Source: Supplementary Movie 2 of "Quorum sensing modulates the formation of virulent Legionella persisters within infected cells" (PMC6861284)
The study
The authors infect amoebae and macrophages with L. pneumophila carrying Timer, a fluorescent reporter of division rate, and use single-cell methods to compare how individual bacteria of one clonal population behave inside host cells.

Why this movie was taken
Acanthamoeba castellanii were infected for 24 h with wild-type L. pneumophila/Timer and lysed. Bacteria with a low green/red Timer ratio (classed as non-growing at that time) were collected by FACS and added to fresh A. castellanii, filmed here by time-lapse confocal microscopy. Single panel: bright field (grey, amoebae) overlaid with Timer fluorescence (bacteria). Timer protein matures slowly from green to red: bacteria that are not dividing accumulate both forms and look red/orange; in dividing bacteria the red form is diluted and they look green. Time post infection is printed at upper left, 0 h to 9 h, in 10 frames (so probably about 1 h apart). No scale bar is shown.

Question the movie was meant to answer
What do the sorted bacteria do in fresh amoebae, as judged by their number, arrangement and Timer colour over time?

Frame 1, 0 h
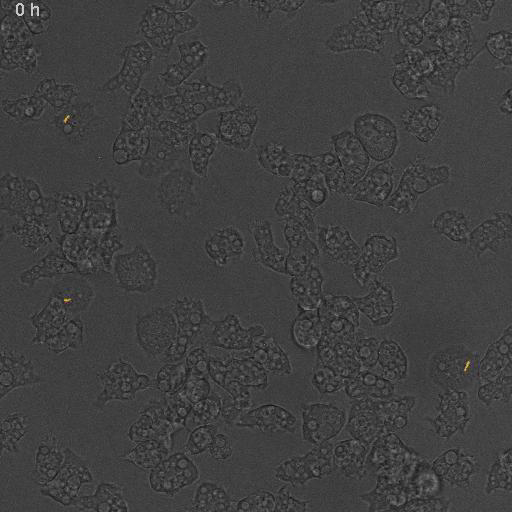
Acanthamoeba trophozoites are crawling phagocytes that normally engulf and digest bacteria, and here they meet Legionella that had not been growing in a previous host. In other work, L. pneumophila survives engulfment by injecting effector proteins through its Dot/Icm secretion system. These divert ER-derived vesicles to the phagosome, building a Legionella-containing vacuole in which the bacterium can replicate. Not every bacterium in a clonal population does so at once, and this experiment asks whether the sorted bacteria are dead, stalled, or able to resume division in a fresh host. Timer reports the answer: growth should dilute the slowly maturing red form, while arrest lets it persist.

At 0 h the hosts look healthy, with irregular, spread outlines and many round vacuoles. Infection is sparse: only three small groups of Timer-positive rods are visible, each lying on or within a flat, faintly contrasted amoeba, and most amoebae carry none. Each group is just one or a few rods, and its signal combines mature and immature Timer, as expected for bacteria that have not divided recently. Whether they are already enclosed in a vacuole cannot be seen, since no membrane is labelled, but their position over the amoebae makes uptake likely.

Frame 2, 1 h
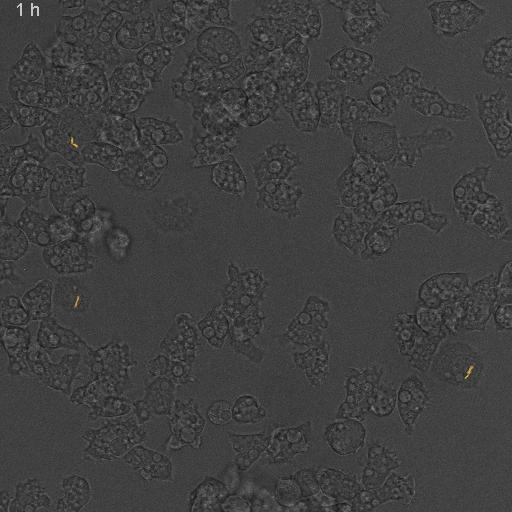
The bacteria have not yet resumed division. The same three sparse groups persist, each still only one or a few rods, and Timer stays weighted to the mature form in all of them, so no dilution has begun. One hour is too short to separate dormancy from lag: in other work, L. pneumophila spends several hours remodelling its vacuole and switching to replicative metabolism before dividing.

The upper-left bacteria, a short bar at 0 h, now show two segments in a V, and the group in the left-hand host has become a single line about one and a half times as long. Because mature and immature Timer brightened together with no shift toward the immature form, rods tipping flat into the focal plane as the host cytoplasm streams explain this better than growth.

The uninfected amoebae have crawled into largely new arrangements, while the two lower infected hosts remain flat and nearly in place, and the upper-left group has moved about half an amoeba's width. In other work, infected Acanthamoeba are less motile (PMC5091012), but that was seen many hours later, and here a flat, faint amoeba without visible bacteria has also stayed put, so infection need not be the cause.

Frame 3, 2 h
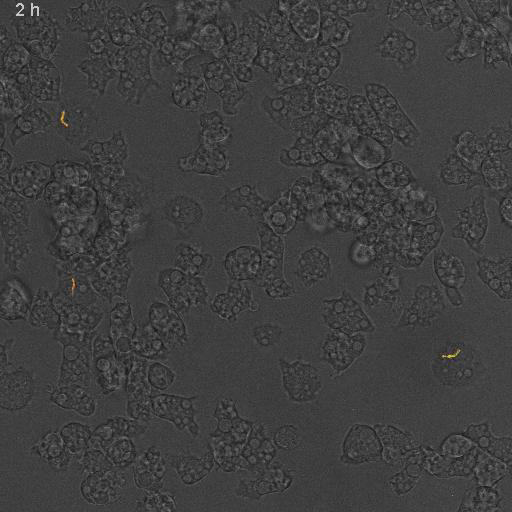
The bacteria in the host at lower right are the first to show signs of waking. Their Timer signal has begun to shift toward the immature form, and the rods now make a longer, bent chain. Fresh Timer synthesis would produce this shift as metabolism restarts, and elongation would add to it by diluting the mature form, so the cells are probably leaving lag. The shift is still small and division is not clear, because rods tilting into the focal plane could also lengthen the chain.

The other two groups lag behind. The upper-left pair has opened from a V into a longer bent line with little Timer change. The bacteria in the left-hand host have gone the other way: their mature signal has strengthened while the immature one has barely changed, as expected if Timer made earlier keeps maturing and little new protein replaces it. Bacteria sorted as one class are thus beginning to diverge, perhaps through differences in vacuole remodelling or in how deeply each was arrested.

The lower-right host stays flat and nearly in place with its vacuoles visible, although the bacteria have moved to another side of it, while its uninfected neighbours crawl and regroup. It therefore appears intact and may be giving the bacteria a stable niche.

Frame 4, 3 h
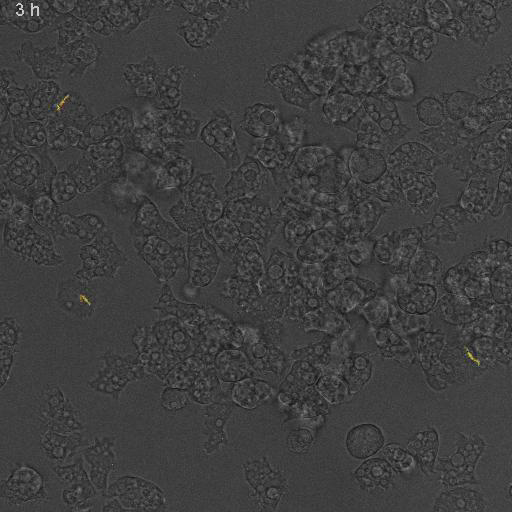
All three groups of bacteria now appear to be leaving arrest. The group in the left-hand host, which carried mostly mature Timer an hour ago, has shifted clearly toward the immature form and looks thicker, with rods partly side by side. The upper-left group has shifted less and forms a longer, nearly straight line. The lower-right group remains the most advanced, but its chain is no longer than before. The difference noted at 2 h therefore looks more like staggered waking than a lasting split.

Bacterial numbers have not clearly risen, so renewed protein synthesis and some elongation probably explain the Timer shift better than repeated division. This would fit bacteria rebuilding their metabolism before rapid growth.

Uninfected amoebae have gathered into a large central aggregate and crowded around the lower-right host. The left-hand host stays flat and has been left isolated as its neighbours moved away, consistent with reduced motility, though infection is not proven to be the cause.

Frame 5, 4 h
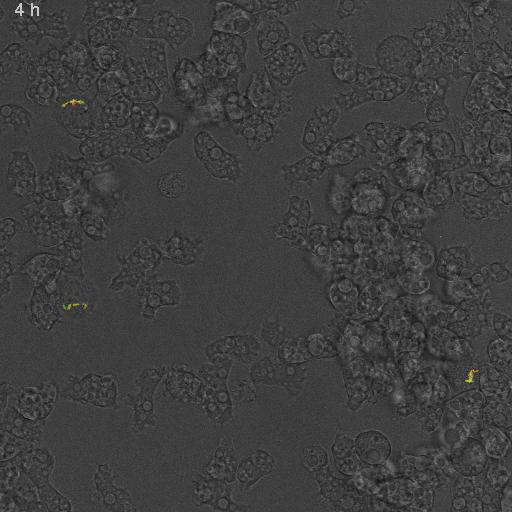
The bacteria in the left-hand host have probably begun to grow and divide. Their compact cluster has opened into a longer, curved row of several short segments, and their Timer signal has moved furthest toward the immature form, as expected when growth dilutes the old mature protein. They have overtaken the lower-right group, so its early Timer shift at 2 h did not predict the fastest growth. That group is now a thicker zigzag with a mixed signal, which could reflect extra rods or simply folding.

The upper-left group has also lengthened into an arched chain, but a patch of mature Timer persists near its middle. One rod may be slower to resume growth than its neighbours, although overlapping rods could look similar.

The three infected hosts remain flat and close to their earlier positions, while the large aggregate of uninfected amoebae has left the centre. The hosts therefore still appear intact as bacterial growth starts.

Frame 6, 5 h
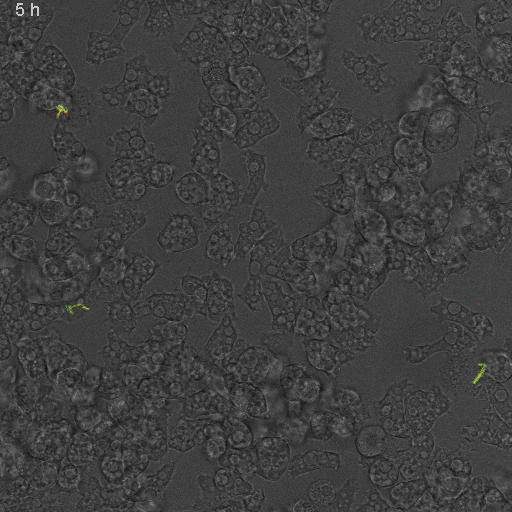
All three bacterial groups are now in, or close to, active growth, with the lower-right group changing most. Its mixed-Timer zigzag has become a longer, thick bar with a hooked end, and the immature form now dominates along its whole length. A thicker, longer group together with this shift suggests that added biomass, not just refolding, is diluting the mature protein. Because the change took only an hour, new Timer synthesis probably contributes too, and individual rods cannot be counted.

The upper-left group has folded into a compact, branched cluster. Its mature-Timer patch has faded to a trace, so the suspected slow rod is probably resuming growth as well. The left-hand group stays strongly shifted and has gained a side branch, but looks little larger.

The crowd around the lower-right host has dispersed, exposing a flat, granular amoeba still around the bacteria. The bacteria have barely moved while uninfected cells regrouped, and no group has scattered as it might if its host had lysed.

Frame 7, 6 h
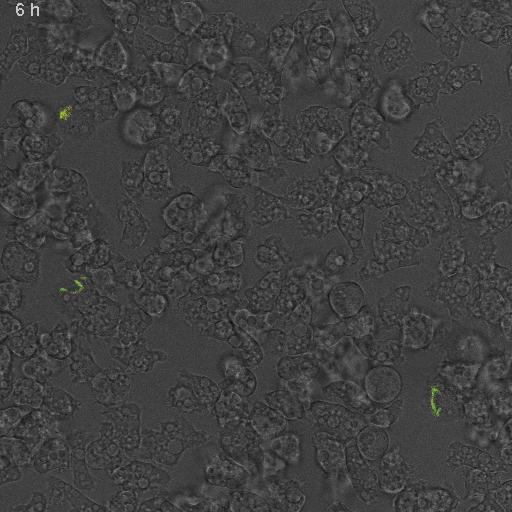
Growth is continuing in the left-hand and lower-right hosts, where immature Timer now dominates strongly, so newly made biomass is diluting the old protein. The lower-right bar has opened into a longer, curved band with rods splayed at its lower end, and the left-hand group has spread into several separate segments. Both fit continued elongation and division, although exact counts remain impossible.

The upper-left bacteria have packed into a dense clump that shifts only a little further toward immature Timer, and some mature signal remains at one edge. They are now clearly the slowest of the three: both forms are still strong in the clump, so new protein is being made, but these bacteria have probably diluted their old protein through fewer divisions.

The lower-right group has moved about an amoeba's width, still bordering a faint, granular host. That host has probably crept or been pushed by neighbours, so infection has not fixed it in place. No group has dispersed as after host lysis.

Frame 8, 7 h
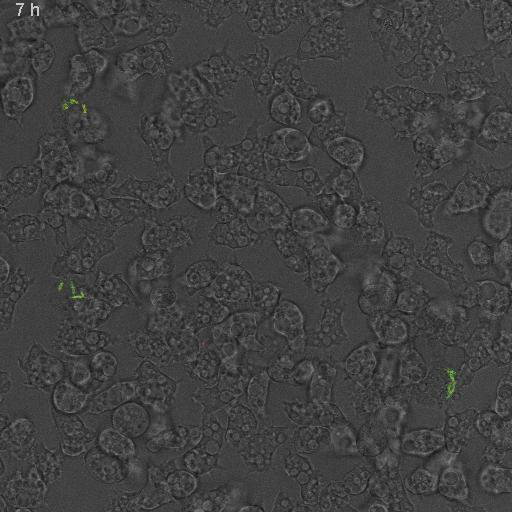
All three groups are growing, and the upper-left bacteria now shift faster, though they still trail. Their dense clump has opened into an arched row with one segment set apart, leaving only a yellowish trace of mature Timer. Their balance of the two forms is about where the lower-right bacteria stood two hours ago, and those have moved on just as far. The upper-left delay therefore looks like a late start that persists as a gap of about two hours, rather than lasting arrest.

The left-hand bacteria remain strongly shifted but look no more numerous. A short segment now lies apart from an L-shaped row, and unlabelled membranes leave it unclear whether they share a vacuole. The lower-right band has become wavy and looped, probably rods lying side by side, within a flat, granular host that has moved about half an amoeba's width.

A faint speck of mature-form signal lies among central amoebae, like one near the lower-right host at 5 h that was gone by 6 h. Neither carries any immature signal, whereas the resting bacteria at 0 h carried both, so these specks are more likely noise or debris than arrested bacteria.

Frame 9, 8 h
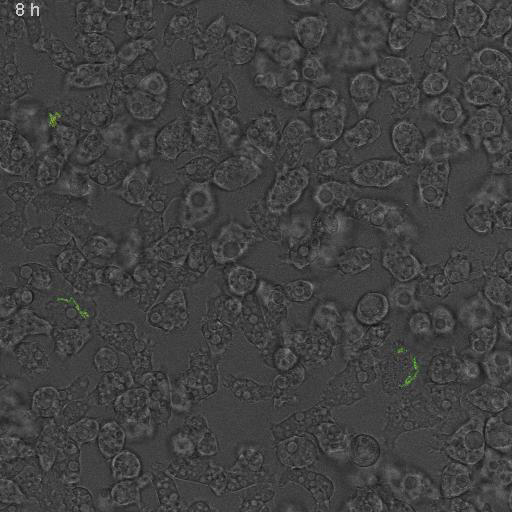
Growth is probably continuing in the lower-right host, where the looped band has unfolded into a long arc with a separate segment at one end. The arc is about a third longer than the folded band, although unfolding accounts for part of the gain. Immature Timer dominates throughout, as expected after sustained dilution. The arc borders a granular region of the flat host, so the bacteria may be lining a vacuole or be pushed aside by cytoplasm. Host and bacteria have shifted together by most of an amoeba's width, without dispersal.

In the left-hand host, the separate segment and L-shaped row now form one curved line beside a round vacuole or nucleus, so their separation at 7 h need not have meant separate vacuoles. Its immature Timer has also become more dominant, so dilution goes on.

The upper-left bacteria have clumped again, yet their Timer has moved further toward the immature form. They still hold the most mature protein of the three groups, probably after fewer divisions, but they are advancing steadily. The central speck is no longer visible, leaving no support for an additional arrested bacterium.

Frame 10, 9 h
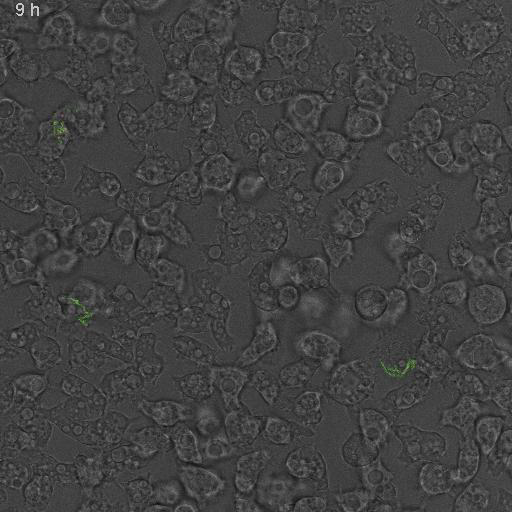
By 9 h, the bacteria in the lower-right host form a broad cup, still dominated by immature Timer. The cup covers more area than the arc did, but its total Timer signal has not risen and the balance of the two forms has nearly levelled off, so further division in this hour is likely but not shown; slight defocus could also broaden it. The cup curves around a granular region of the faint host, so the arc has swung around with its host's contents rather than dispersed, and no lysis is visible.

The left-hand bacteria have a thicker, branched lower end, but the group as a whole is shorter and covers no more area, so refolding explains this shape at least as well as division. Its continued shift toward immature Timer does fit ongoing growth.

The upper-left cluster has loosened and dimmed and still carries a trace of mature Timer, so it remains the slowest group, though its shift has continued. Faint specks beside it, over a neighbouring amoeba, could be rods out of focus, and spread to a new host is not shown.

Across the movie, the sorted bacteria in all three groups behaved as viable cells that resumed growth in fresh hosts, at differing pace. Uninfected amoebae kept crawling and came to fill most of the open spaces.

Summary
Legionella survives in amoebae by using secreted effectors to turn its phagosome into a replicative vacuole, as known from other work. Here, bacteria sorted as non-growing met fresh Acanthamoeba. At 0–1 h, three groups of one or a few rods lay on or in flat hosts and carried mixed mature and immature Timer, as expected for arrest or lag. The lower-right group began to shift toward immature Timer first, at 2 h, while the left-hand group was still becoming more mature; the others followed by 3–4 h without a clear early rise in number. Renewed protein synthesis probably began this shift, with growth then diluting the mature protein. From 5 h the groups were larger, and by 9 h the lower-right bacteria formed a broad cup and the left-hand group a branched row. The upper-left group grew into a cluster and shifted steadily, but about two hours behind the lower-right group, so it kept mature Timer longest. No host visibly lysed, while the surrounding amoebae crawled and crowded the field.

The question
In fresh amoebae, the sorted bacteria visible here left arrest and multiplied. Each group went from one or a few rods (0 h) to a larger cluster or row (7 and 9 h); between 1 and 9 h the area of bacteria roughly doubled in the upper-left group and grew about three-fold in the other two. Timer shifted from mostly mature to mostly immature, with an immature-to-mature ratio of about 0.7 at 0 h and 2 to 3 at 9 h in display units. In the companion movie of unsorted bacteria, some rods kept a low ratio (about 0.5–0.8) as late as 26 h while growing ones rose many-fold, so time and imaging alone do not produce the shift. Growth of these three groups is clear; the exact division rate is not, because rods overlap and leave focus. Total mature signal also fell by about half after 4–6 h, which dilution alone would not do, so bleaching, turnover or rods leaving the focal plane must contribute. The movie answers the question partly: three groups cannot give the fraction that resumes growth, and bacteria that died or were digested could go unseen. It has no sorted growing bacteria for comparison, and uptake is inferred because vacuole membranes are unlabelled.

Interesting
The bacteria often lie in rows, chains and arcs (2, 5 and 9 h), and growing bacteria in the companion movie also form long arcs, there along the host's edge. Daughters may stay end to end, or a narrow vacuole or neighbouring organelles may constrain them. The arrangement is clear; its cause is a guess. Vacuole-membrane and septum markers in 3D would separate these.

The infected hosts are flat and faint already at 0 h, before growth. Early effectors could flatten them, or flat cells could be more permissive. In other work, Acanthamoeba filmed from 16 h after infection became rounded instead (PMC5091012), so flattening is not an established effect. I am moderately sure of the association, but only three hosts are involved and flat amoebae without visible bacteria also occur. Filming from before contact, with wild-type and Dot/Icm-deficient bacteria, would test the order.

By 9 h many amoebae look rounder and less filled with small vacuoles than at 0 h, even without visible bacteria. This could reflect a change in feeding, osmotic state or early stress from the medium or imaging. Confidence is low because crowding and focus also changed. Uninfected controls with a fluid-phase tracer, with and without laser exposure, would tell.

